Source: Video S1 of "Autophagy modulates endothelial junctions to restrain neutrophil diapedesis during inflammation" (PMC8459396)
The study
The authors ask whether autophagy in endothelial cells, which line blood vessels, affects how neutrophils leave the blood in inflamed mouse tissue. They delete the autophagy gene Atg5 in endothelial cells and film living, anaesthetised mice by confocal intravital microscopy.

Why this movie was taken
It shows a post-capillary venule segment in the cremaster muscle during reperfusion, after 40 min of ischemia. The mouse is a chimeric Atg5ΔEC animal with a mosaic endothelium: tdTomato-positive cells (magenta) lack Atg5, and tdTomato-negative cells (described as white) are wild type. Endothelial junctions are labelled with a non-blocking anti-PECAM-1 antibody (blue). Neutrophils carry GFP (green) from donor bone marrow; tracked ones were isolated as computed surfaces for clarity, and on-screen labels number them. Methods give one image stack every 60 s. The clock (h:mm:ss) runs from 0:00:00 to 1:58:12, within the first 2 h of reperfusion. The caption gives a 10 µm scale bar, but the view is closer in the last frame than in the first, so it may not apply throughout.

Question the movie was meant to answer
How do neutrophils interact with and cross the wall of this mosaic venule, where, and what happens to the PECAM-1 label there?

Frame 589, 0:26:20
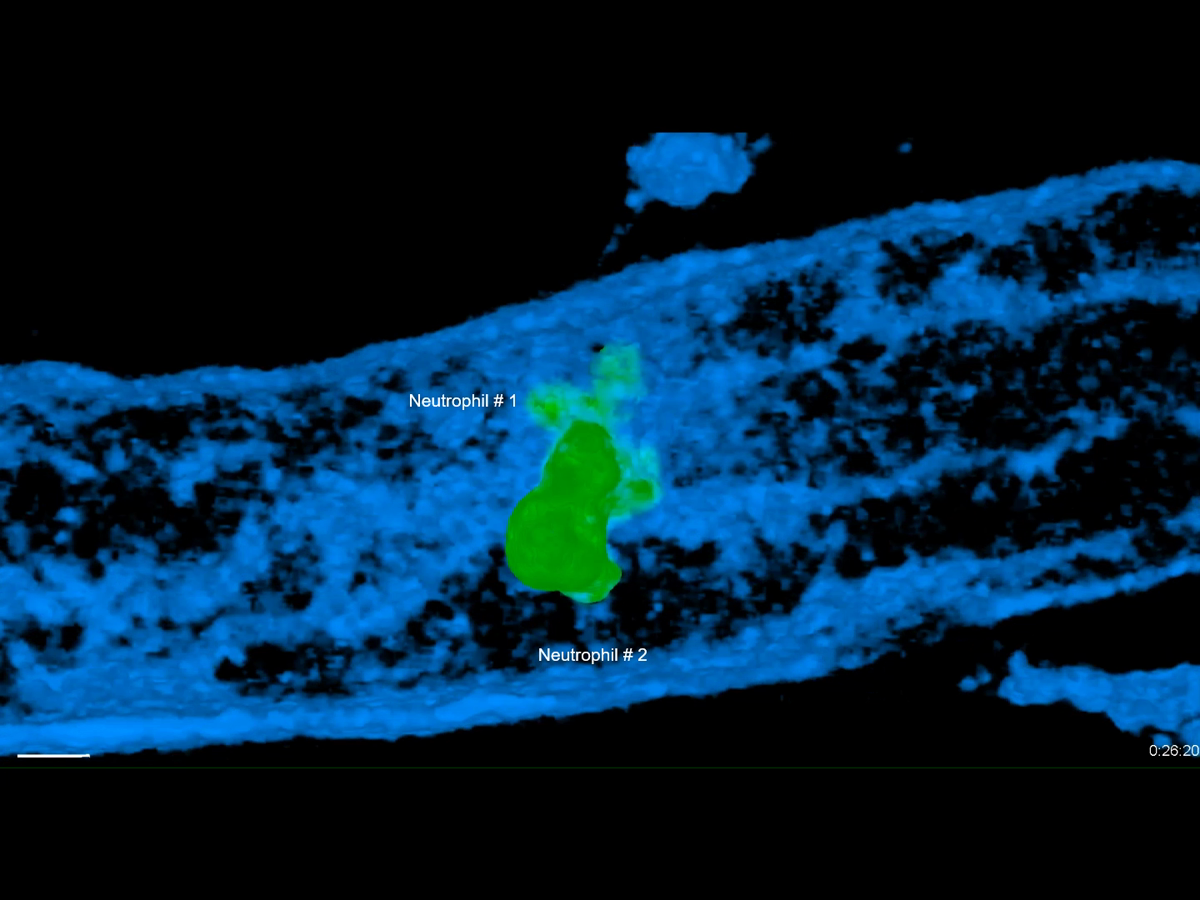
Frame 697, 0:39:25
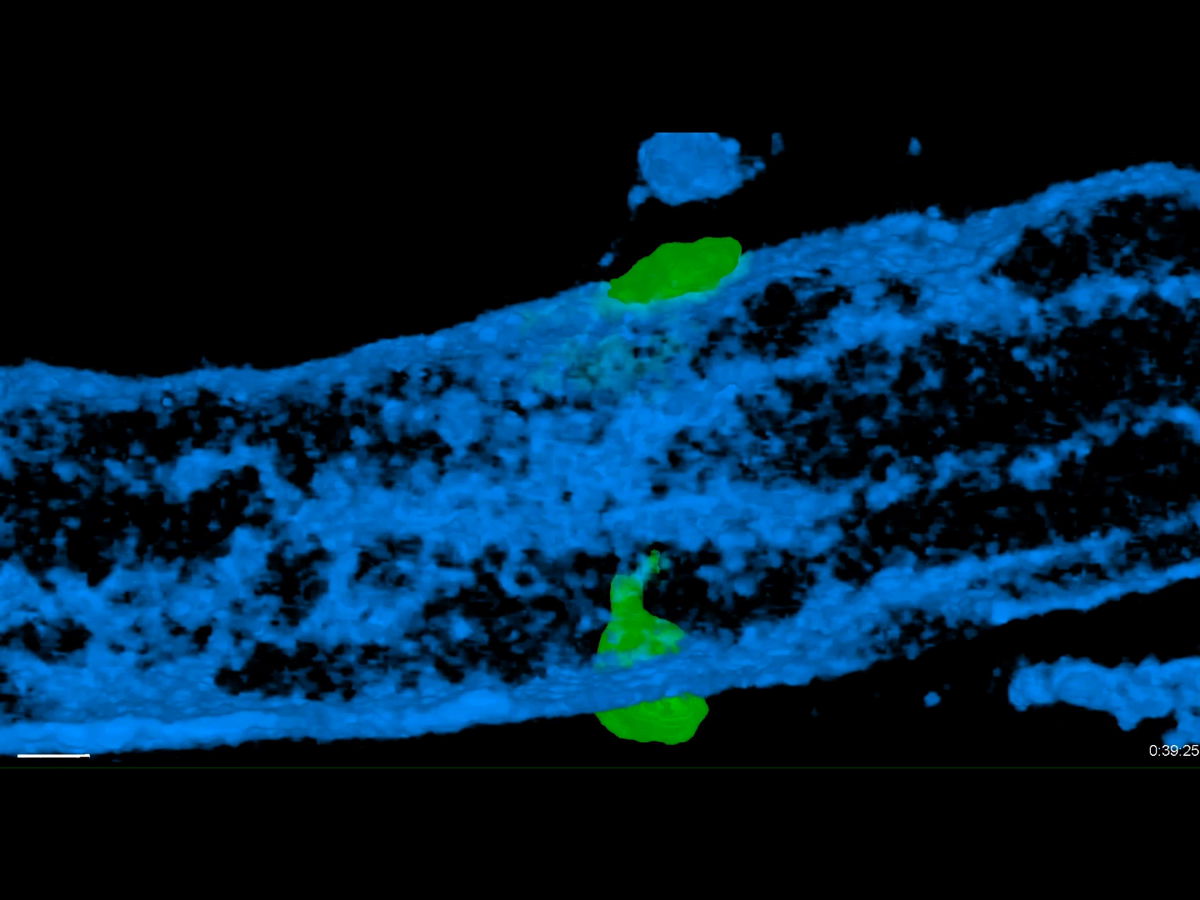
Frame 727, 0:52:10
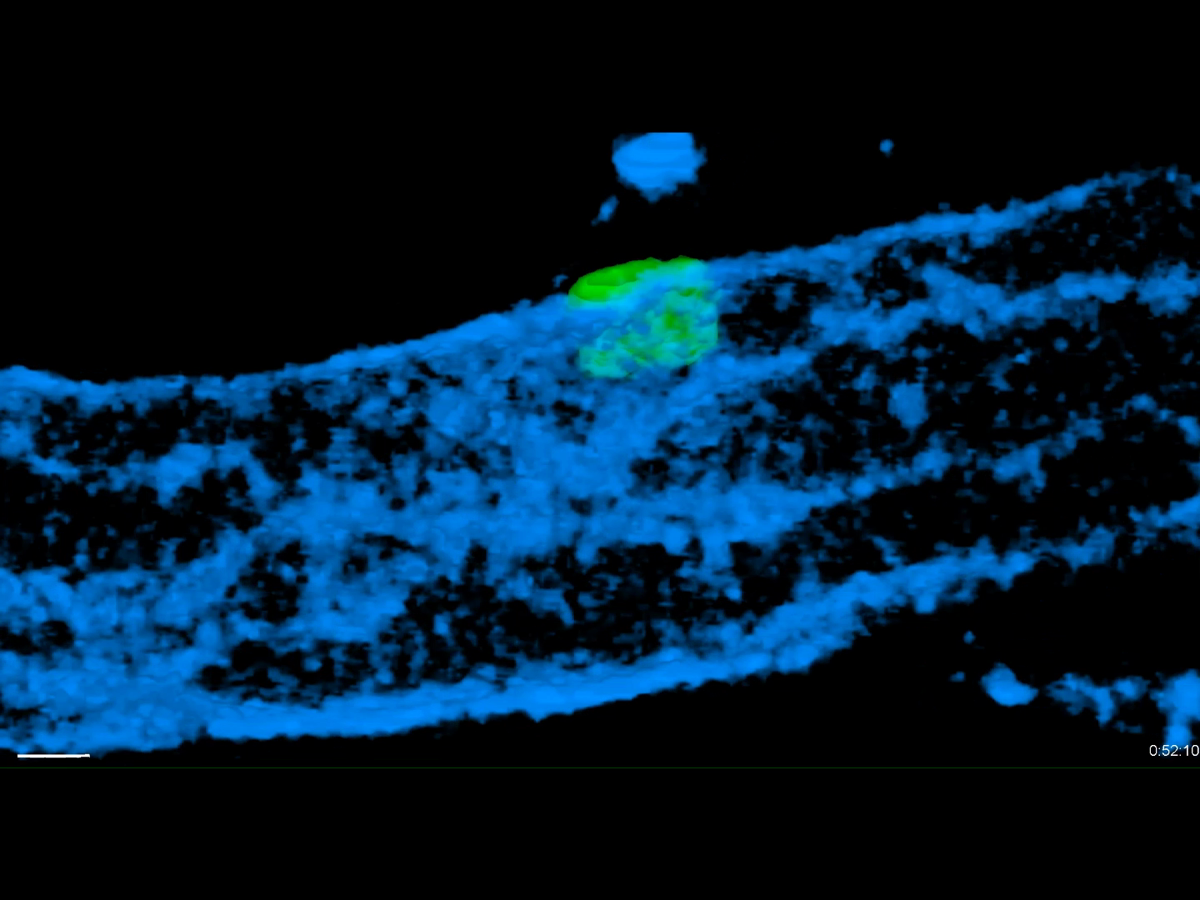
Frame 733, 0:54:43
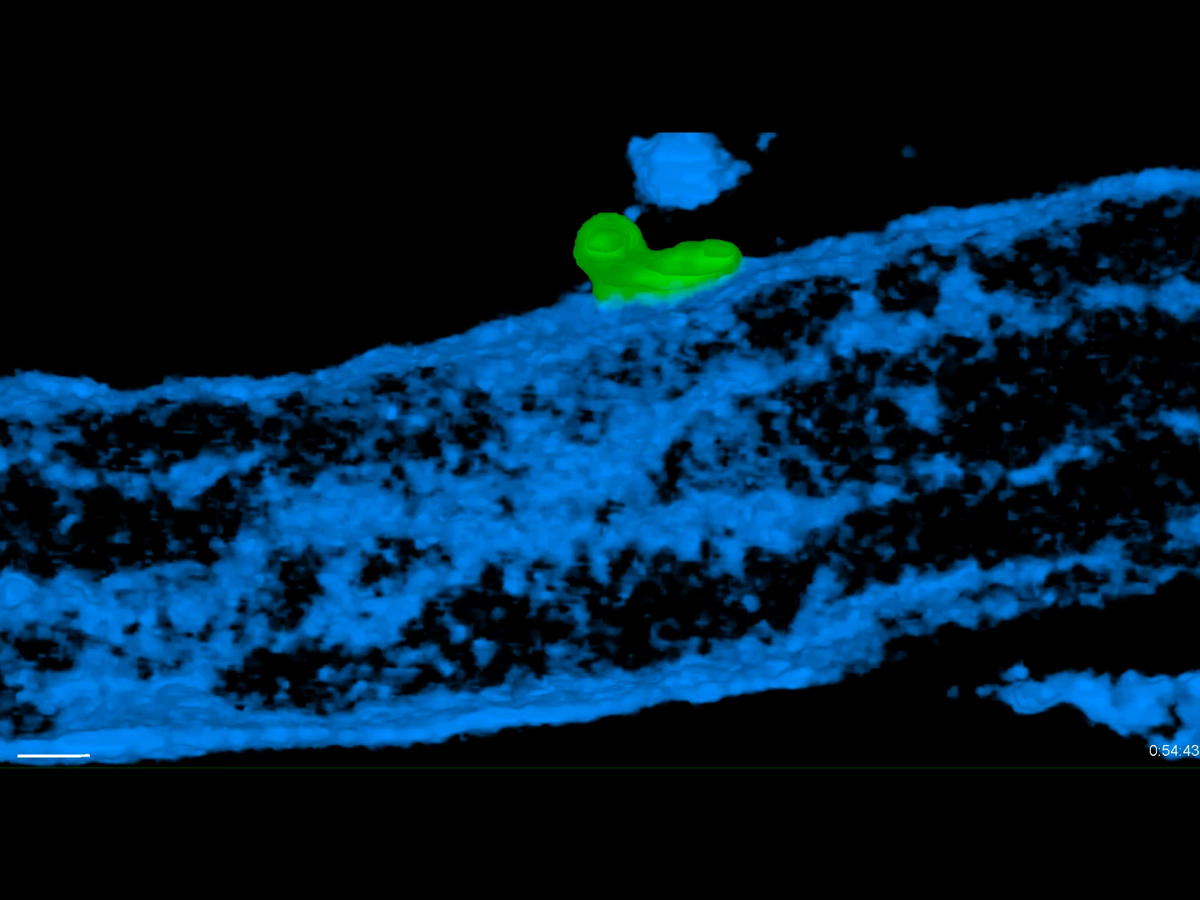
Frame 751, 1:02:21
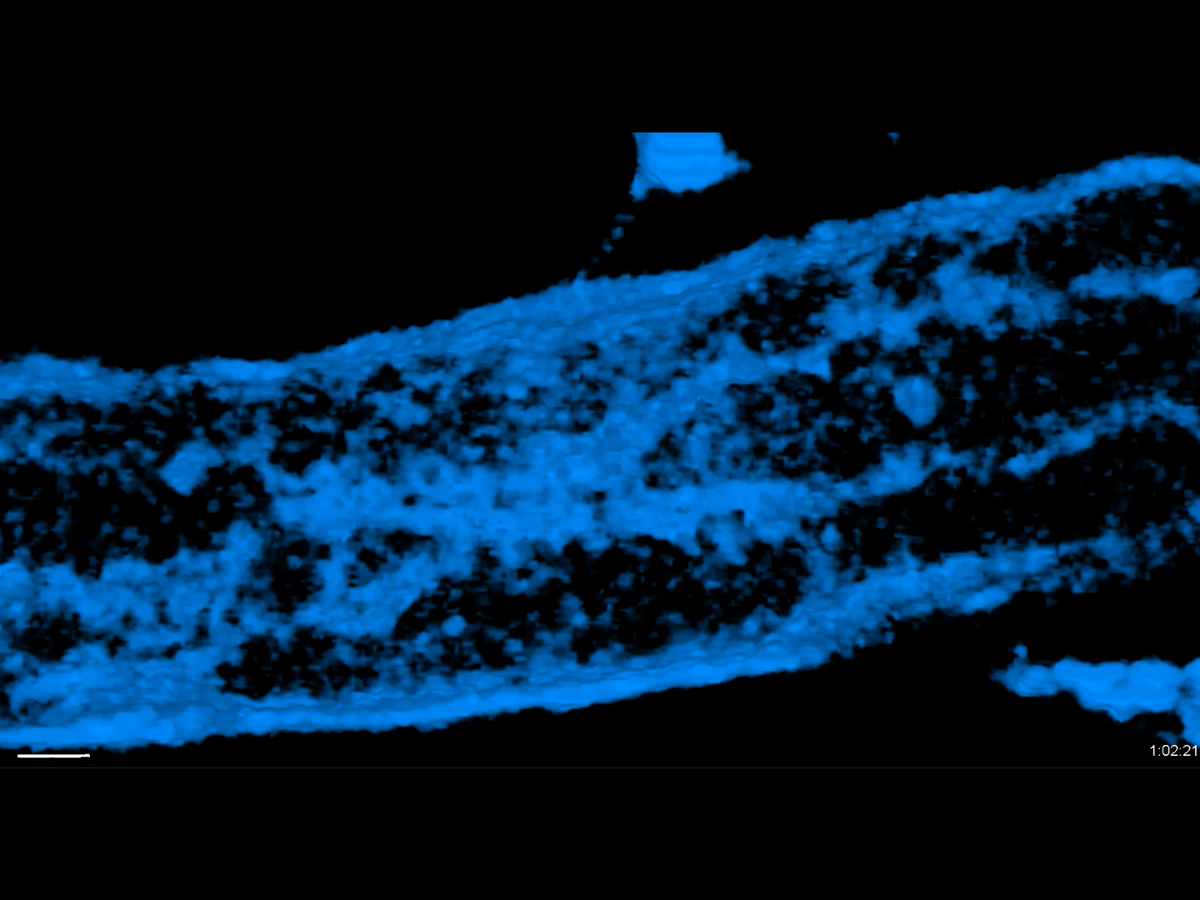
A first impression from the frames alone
One exit site is reused about 85 min after its PECAM-1 label returned. Frames: pore 1 is open at 22:12, label covers it again by 36:52, and neutrophil 4 opens a PECAM-1-free hole at the same place by 1:58:12. Label was present in between, so the pore did not simply stay open. Established: exit hotspots occur in other inflamed venules. Inference: something outlasts the visible repair, such as retained chemokine, an ICAM-1-rich patch, a weak spot in the basement membrane, a pericyte gap, or incomplete junction repair that PECAM-1 does not report.

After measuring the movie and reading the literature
Neutrophils reopen a closed vessel-wall exit hole
In one inflamed mouse vein, one of four tracked white blood cells opened a hole in the vessel lining within about a micrometre of where another cell had left 96 minutes earlier, although the junction label had refilled that spot in between.

First, what could not be tested: whether untracked neutrophils also used the site, whether wild-type junctions do the same, and what molecule or structure is responsible. The file shows only tracked cells and, during crossings, only PECAM-1. Reopening did not repeat in the one other movie opened.

The movie shows four chosen neutrophils leaving a venule whose lining mixes normal and Atg5-null cells. The claim is that the fourth used the exit of the first after its hole had closed. The pixels support this for 1 of 4 pores. My first alignment could have been driven by the holes themselves, so I repeated it with both holes masked. In 6 of 6 image boxes and 3 of 3 chains through pore-free frames, the two pores lie within 1 µm; the other pores lie about 6 and 20 µm away. At the site the label was missing at 0:22:12 and 0:28:12, back at 0:34:19, present in 73 of 73 readable stacks, and missing again at 1:58:12. It was closed for about 84 min. In the surrounding junction band, none of 303 sampled positions showed so deep a hole in those stacks. Across the wider field 45 of 1,432 did, mostly where label was fading.

Three results weaken the idea of an intact, undisturbed site. A patch 2-3 µm away thinned progressively, although other places faded as much. Neutrophil 3, entering 20 µm away, lay under the spot at about 1:24-1:30 with a small hole at its edge. And chance is only weakly excluded: a pair within 1.4 µm arises in 2-6% of random draws, before allowing for the authors' choice of cells.

In Video S2, cells reuse one place, but through a pore that stays open.

The source paper presents this movie as four neutrophils crossing one Atg5-null junction through transient pores and plots hotspot frequency and pore duration. Its Fig 4 shows such junctions to be thickened, with flaps, and more ICAM-1 on Atg5-null lung cells, but no significant CXCL1 rise. Fig S3 adds nothing on reopening. Reuse of exit spots in cremaster was reported independently in 2019.

The likeliest reading (about 60%, inference) is a lasting structural hotspot, perhaps helped by imperfect repair or by neutrophil 3. What is new is one timed example: refilled, then reopened. It concerns one position in one venule and says nothing yet about junctions in general.

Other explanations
Rivals 1 and 2 can act together with the main explanation, so likelihoods overlap.
1. Incomplete repair at the rim (about 20%). For: label-poor patch 2-3 µm away, absent before crossing, growing to 0.354. Against: core fully labelled in 73 of 73 stacks; other places dim as much.
2. Neutrophil 3 re-marked or weakened the site at about 1:24-1:30, so the memory is about 25-30 min (about 15%). For: its body and a small edge hole lie there and the patch deepens afterwards. Against: thinning began before it arrived.
3. Chance within a crowded exit region (about 15%). With four random exits on labelled area, some pair lies within 5 px (0.7 µm) in 1.8% (central box) or 0.6% (larger box) of draws, within 10 px in 6% or 2%, within 20 px in 22% or 8%. Author selection makes these optimistic, and random placement on area is not placement along junctions.
4. Registration, drift or rendering artefact (under 5%). Against: 6 of 6 masked boxes and 3 of 3 chains agree within 1 µm.
5. Untracked neutrophils kept the site in use. Cannot be excluded, because only tracked surfaces are shown; the refilled label argues only against a continuously open pore.

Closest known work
Nearest for this movie: PMC8459396 (source, opened): sequential crossings at one junction with transient pores; does not say that one closed position reopened.
Nearest independent: PMC6456621 (Hyun 2019, opened): two-photon cremaster imaging, neutrophils frequently cross at a site used by others, mainly in the first 120 min. Same: site reuse in the same tissue and time window. Different: no Atg5 deletion, and no label closing and reopening in the passages read.
What is left as new: one timed instance of label refilling for about 84 min and the same micrometre-scale position reopening.
PMC9672103 (opened): pericyte-layer exit hotspots near mast cells, a different layer. PMC9827561 (opened): ICAM-1-high cultured cells mark hotspots. PMC8437435 (opened): junctional membrane protrusions mark hotspots. PMC10503216 (opened): ICAM-2 helps cells find hotspots. PMC3448630 and PMC4737874 (abstract openings only): basement-membrane low-expression regions; contractile endothelial pores.

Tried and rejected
First key-frame threshold kept one frame and was redone. The idea that the holes had aligned themselves was tested by masking them and rejected. A pore that simply stayed open was rejected by 73 of 73 closed stacks. The thin rim as a unique scar was not upheld: other positions dim as much or more. Dark holes as proof of pores in general was not upheld outside the junction band: 45 of 1,432 positions reach 0.9 dark without a labelled pore. A search in PMC11387759 for hotspots or pores gave no match. Untracked exits cannot be mapped because raw GFP is not shown.

